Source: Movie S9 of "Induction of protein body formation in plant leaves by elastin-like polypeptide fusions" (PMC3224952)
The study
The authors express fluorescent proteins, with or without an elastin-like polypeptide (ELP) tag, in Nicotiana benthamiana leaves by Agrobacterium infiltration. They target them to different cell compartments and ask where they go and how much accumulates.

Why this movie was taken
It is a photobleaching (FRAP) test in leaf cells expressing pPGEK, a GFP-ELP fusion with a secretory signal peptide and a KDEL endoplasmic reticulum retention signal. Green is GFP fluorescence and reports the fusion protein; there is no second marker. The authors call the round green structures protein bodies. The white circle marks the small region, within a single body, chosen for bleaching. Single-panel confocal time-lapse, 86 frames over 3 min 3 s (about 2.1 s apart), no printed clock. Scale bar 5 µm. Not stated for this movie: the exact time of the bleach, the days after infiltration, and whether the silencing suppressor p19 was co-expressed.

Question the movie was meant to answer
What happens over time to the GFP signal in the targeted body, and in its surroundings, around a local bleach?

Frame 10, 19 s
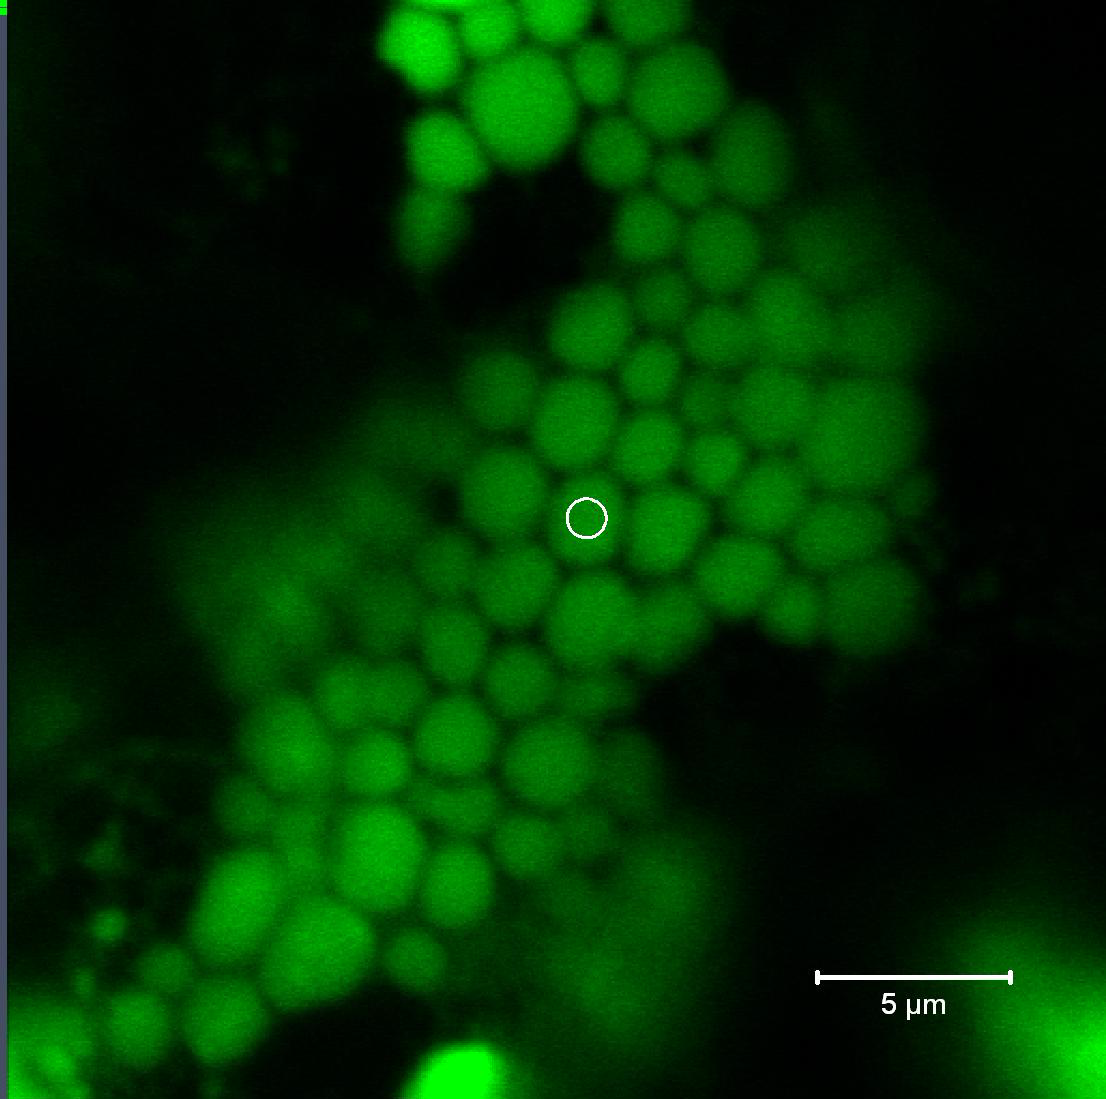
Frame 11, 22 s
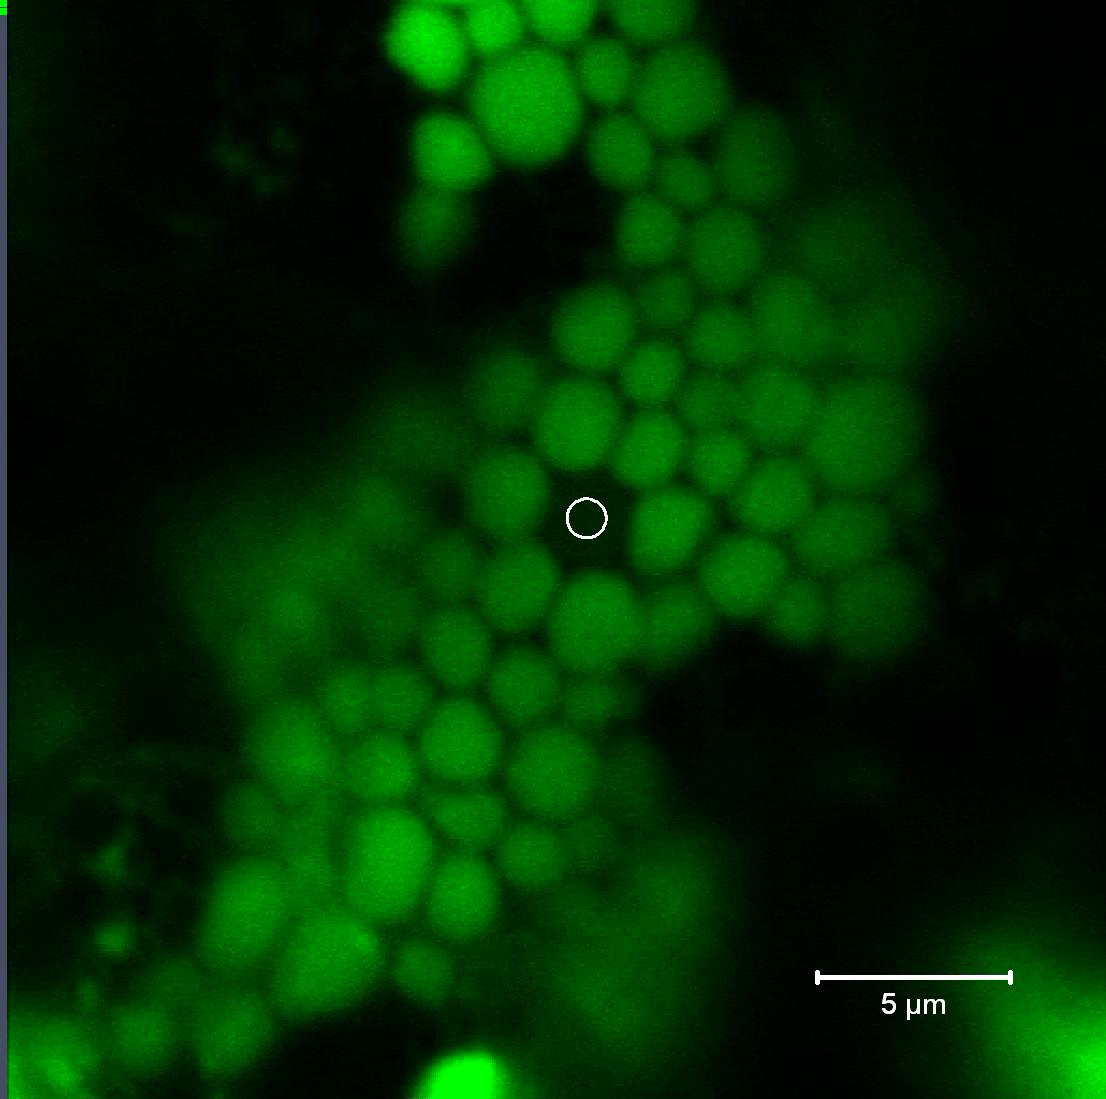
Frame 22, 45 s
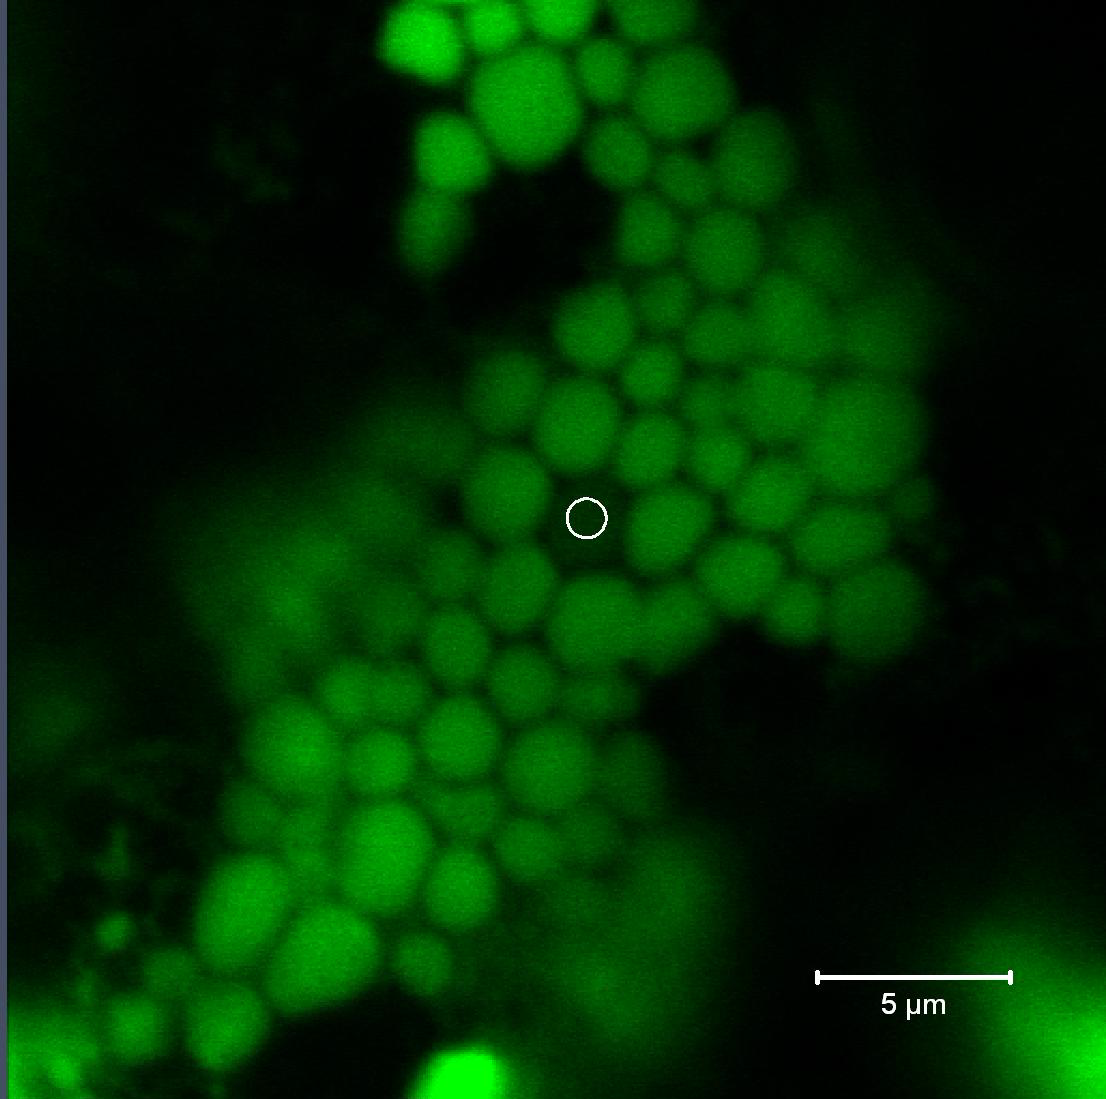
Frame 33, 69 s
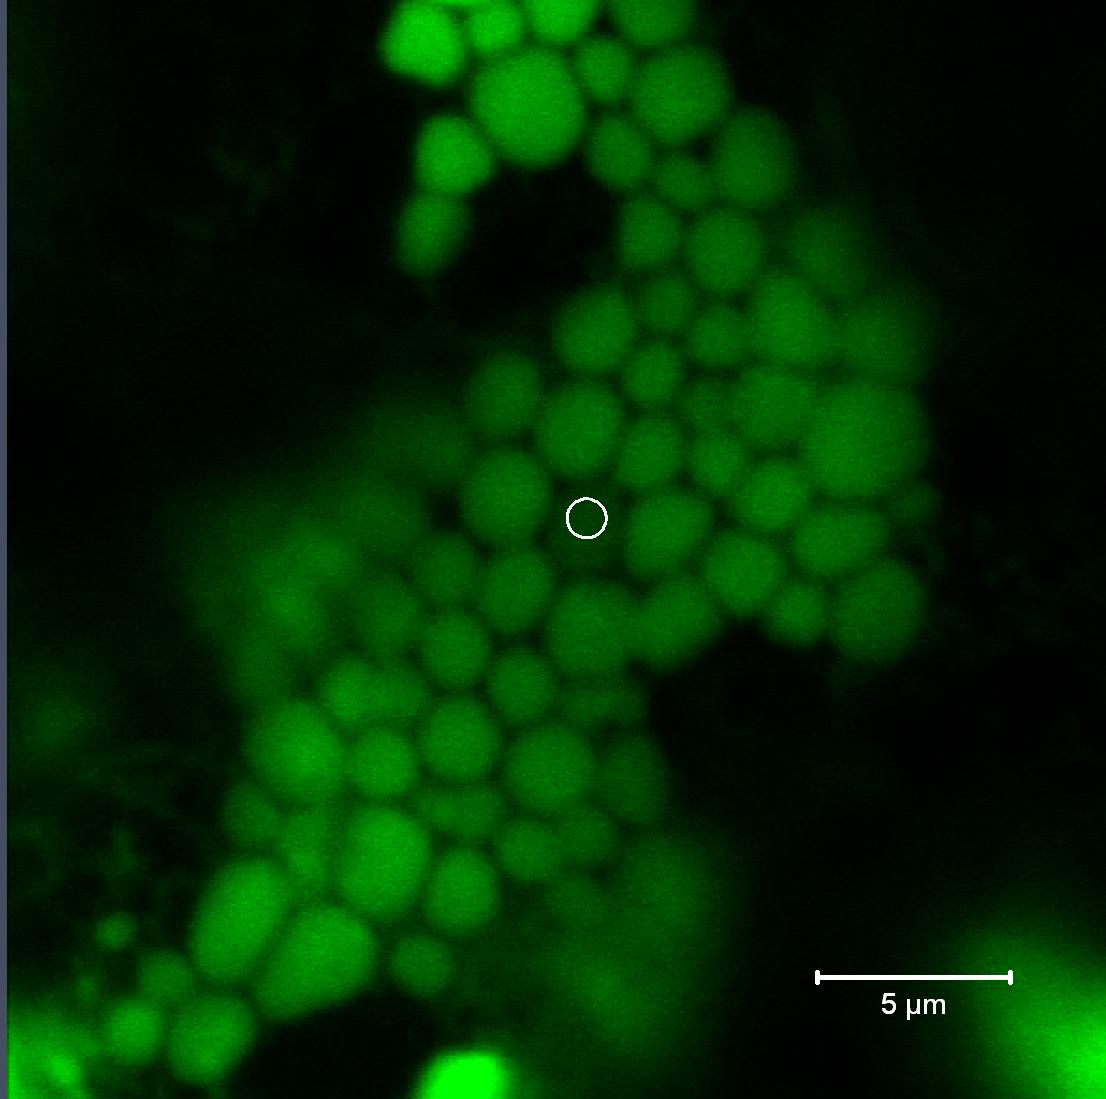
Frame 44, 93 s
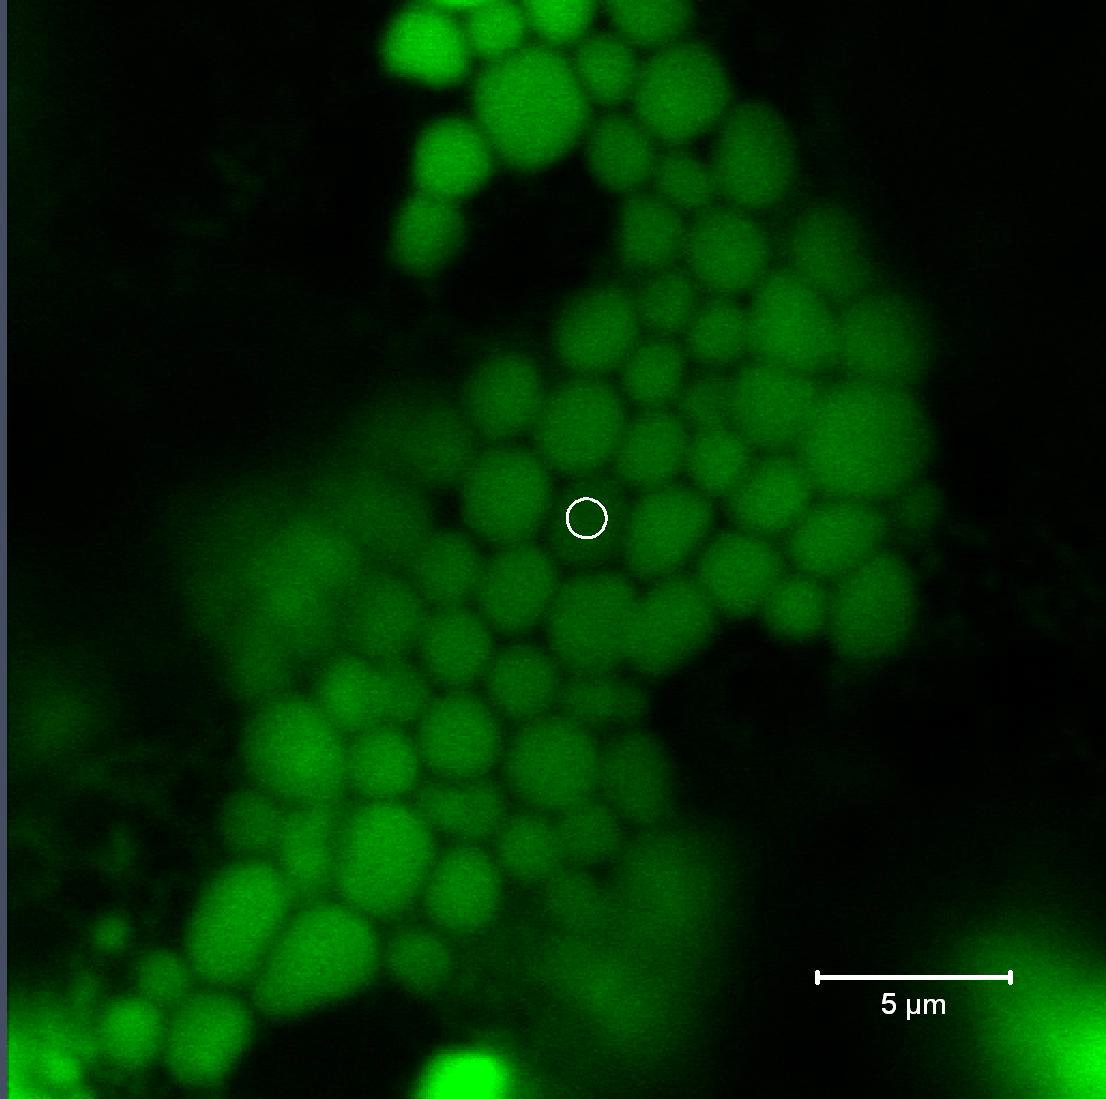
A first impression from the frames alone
Two separate exchange speeds: mixing within a body in about two seconds, exchange with the outside over about a minute. Seen: the circle covers only the middle of a body about 2 µm wide, yet at frame 11 the whole body is dark out to its outline while touching bodies stay bright. It then brightens evenly over tens of seconds, with no inward gradient. Inference: the stored fusion is fluid inside, and crossing into the body is the slow step. Two mechanisms fit and cannot be separated here: narrow membrane necks to the ER, or a condensed phase that molecules leave only rarely. Alternative for the loss: the bleaching light may have covered more of the body than the drawn circle, so internal mixing is inferred. The slow return is what the movie was made to test; the gap between the two speeds is less obvious from the background.

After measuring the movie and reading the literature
Stored protein mixes quickly inside, refills slowly
Bleaching a small spot in one plant-cell protein body darkened the whole body out to its own outline but not its neighbours, and it then refilled over about a minute; the authors reported both halves, and a later paper showed them more directly.

Leaf cells packed with a GFP-ELP-KDEL fusion store it in round bodies derived from the ER. The first reader saw a small bleach circle black out one whole body at once, while refilling took tens of seconds, and proposed a fluid interior behind a slow gate.

The decisive controls do not exist here: no fixed tissue, no stated bleach time and no fast frames. "Two seconds" is therefore only the frame interval. What follows rests on one body in this movie, one in S11 and one bleached group in S10.

The observation holds. The circle covers about 19% of the body. At frame 11 the middle stood at 0.20 of its earlier brightness and the rest of the body at 0.22; touching bodies lost no more than distant ones (0.928 v 0.935). In 24 of 24 directions the dark region ended near the body's own outline and followed its irregular shape (r 0.87). Recovery was nearly even, with a time constant of 30 s uncorrected and 53-60 s corrected for fading.

Taken by its radial profile alone, this movie does not rule out a wide bleaching beam: such a model with a constant background fits almost as well. S11 is the better test. A circle about 1.8 µm wide dimmed a body about 6 µm wide equally from centre to 2.7 µm. At 3.5 µm from the circle centre, pixels inside the body kept 0.899 and pixels outside 0.970; smooth light spread cannot be that flat inside and stop there. Mixing inside the body is the best reading in 2 of 2 bodies.

The slow return is seen, but its source is not. Touching bodies fade more than far ones, as donors should, yet the same difference existed before the bleach. In S11, 3 of 10 tracked nearby bodies lost clearly more signal, which hints at uneven links. In S10 the edge of the bleached group refilled ahead of its centre, but drift weakens this and body-by-body tracking failed. GFP recovering by itself is a known artefact and is not excluded as a part of the return.

None of this is new. The paper says a region within a body could not be bleached separately, that the protein is very mobile inside, that loss and recovery were uniform, and that most fluorescence returned within 5 min. Figures 4-7 show no FRAP. A 2016 paper photoconverted part of one such body: all of it switched rapidly, green returned in about 2 min, and converted protein reached other bodies. Whether the gate is a membrane link or slow release from a condensed phase remains untested; even recovery fits several such steps.

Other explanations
1. Bleaching light wider than the circle, no mixing. For: S9 radial profile is nearly fitted by light with sigma about 0.34 µm, saturating dose and a free floor; bleach profile unmeasured. Against: the edge tracks the non-circular outline, and in S11 a sharp step occurs at the outline at equal radius. About 5% as sole cause; a contribution in S9 is likely.

2. Reversible GFP bleaching (photoswitching), a known FRAP artefact, would also look even. Against: transfer was later seen by photoconversion in the same kind of body. The S10 edge-before-centre refill (68 v 125 s) is against it only weakly, because bodies drift and body-by-body tracking failed by locking on the drawn circle. About 8% as main cause; a partial contribution is not excluded in these movies.

3. Focus drift or movement. For: field-wide dip at frames 11-13. Against: the target keeps its outline and rises while 5 of 5 touching bodies fall. About 3%.

4. Local synthesis on the body's ribosomes, allowed by the authors. About a minute is fast for synthesis plus GFP maturation (inference). Under 3%.

5. Necks or ER links v slow release from a condensed phase: not separable here. A condensate model shows that several non-diffusion-limited steps all give uniform recovery. ER links are favoured about 70:30 from PMC4876836.

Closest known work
PMC4876836 (opened) is the nearest outside paper: irradiating part of one GFP-ELP body converts the entire body rapidly, green recovers in about 2 min, and red signal spreads to neighbours, attributed to ER links. Same two speeds, stronger method; it cites this FRAP. Zera bodies exchange far more slowly.

PMC3224952 (source, opened): both halves stated, without time constants or profiles.

PMC13645380 (passages): condensate model; uniform recovery when internal diffusion is not limiting. Different system.

PMC4169462 (passages): photoswitching as a FRAP artefact.

Left as new: only the numbers for this movie (edge tracking, time constants), not the finding.

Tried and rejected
Touching bodies as the source of the refill in S9: near bodies end at 0.59, far ones at about 0.75, but the near-far slope difference was already -0.68% per frame (CI -1.03 to -0.29) before the bleach, against -0.63 and -0.62 after it. Not attributable to the bleach.

Uneven connection in S11: with tracking, 3 of 10 bodies 4-8 µm away ended at 0.73, 0.78 and 0.85, while 7 of 10 ended at 0.93-0.98. The 3 were flat or rising slightly before the bleach, or fell by 2%. A lead for loss through connections; one movie, and movement of 0.5-0.8 µm could contribute.

S10 by individual body: tracking locked on the circle line and gave no usable centre-v-edge count. The corrected S10 centre fit did not converge.

Simple light-only simulations without a floor looked decisive against wide light; fitting a floor removed that for S9 alone. The first outline test in a check was void; a check repeats it clear of the circle line. The S11 segmentation in a check leaked outwards (8.3 µm equivalent diameter), so its "inside" values beyond about 4 µm are not used. The first scale-bar reading was wrong; 198 px = 5 µm is used.

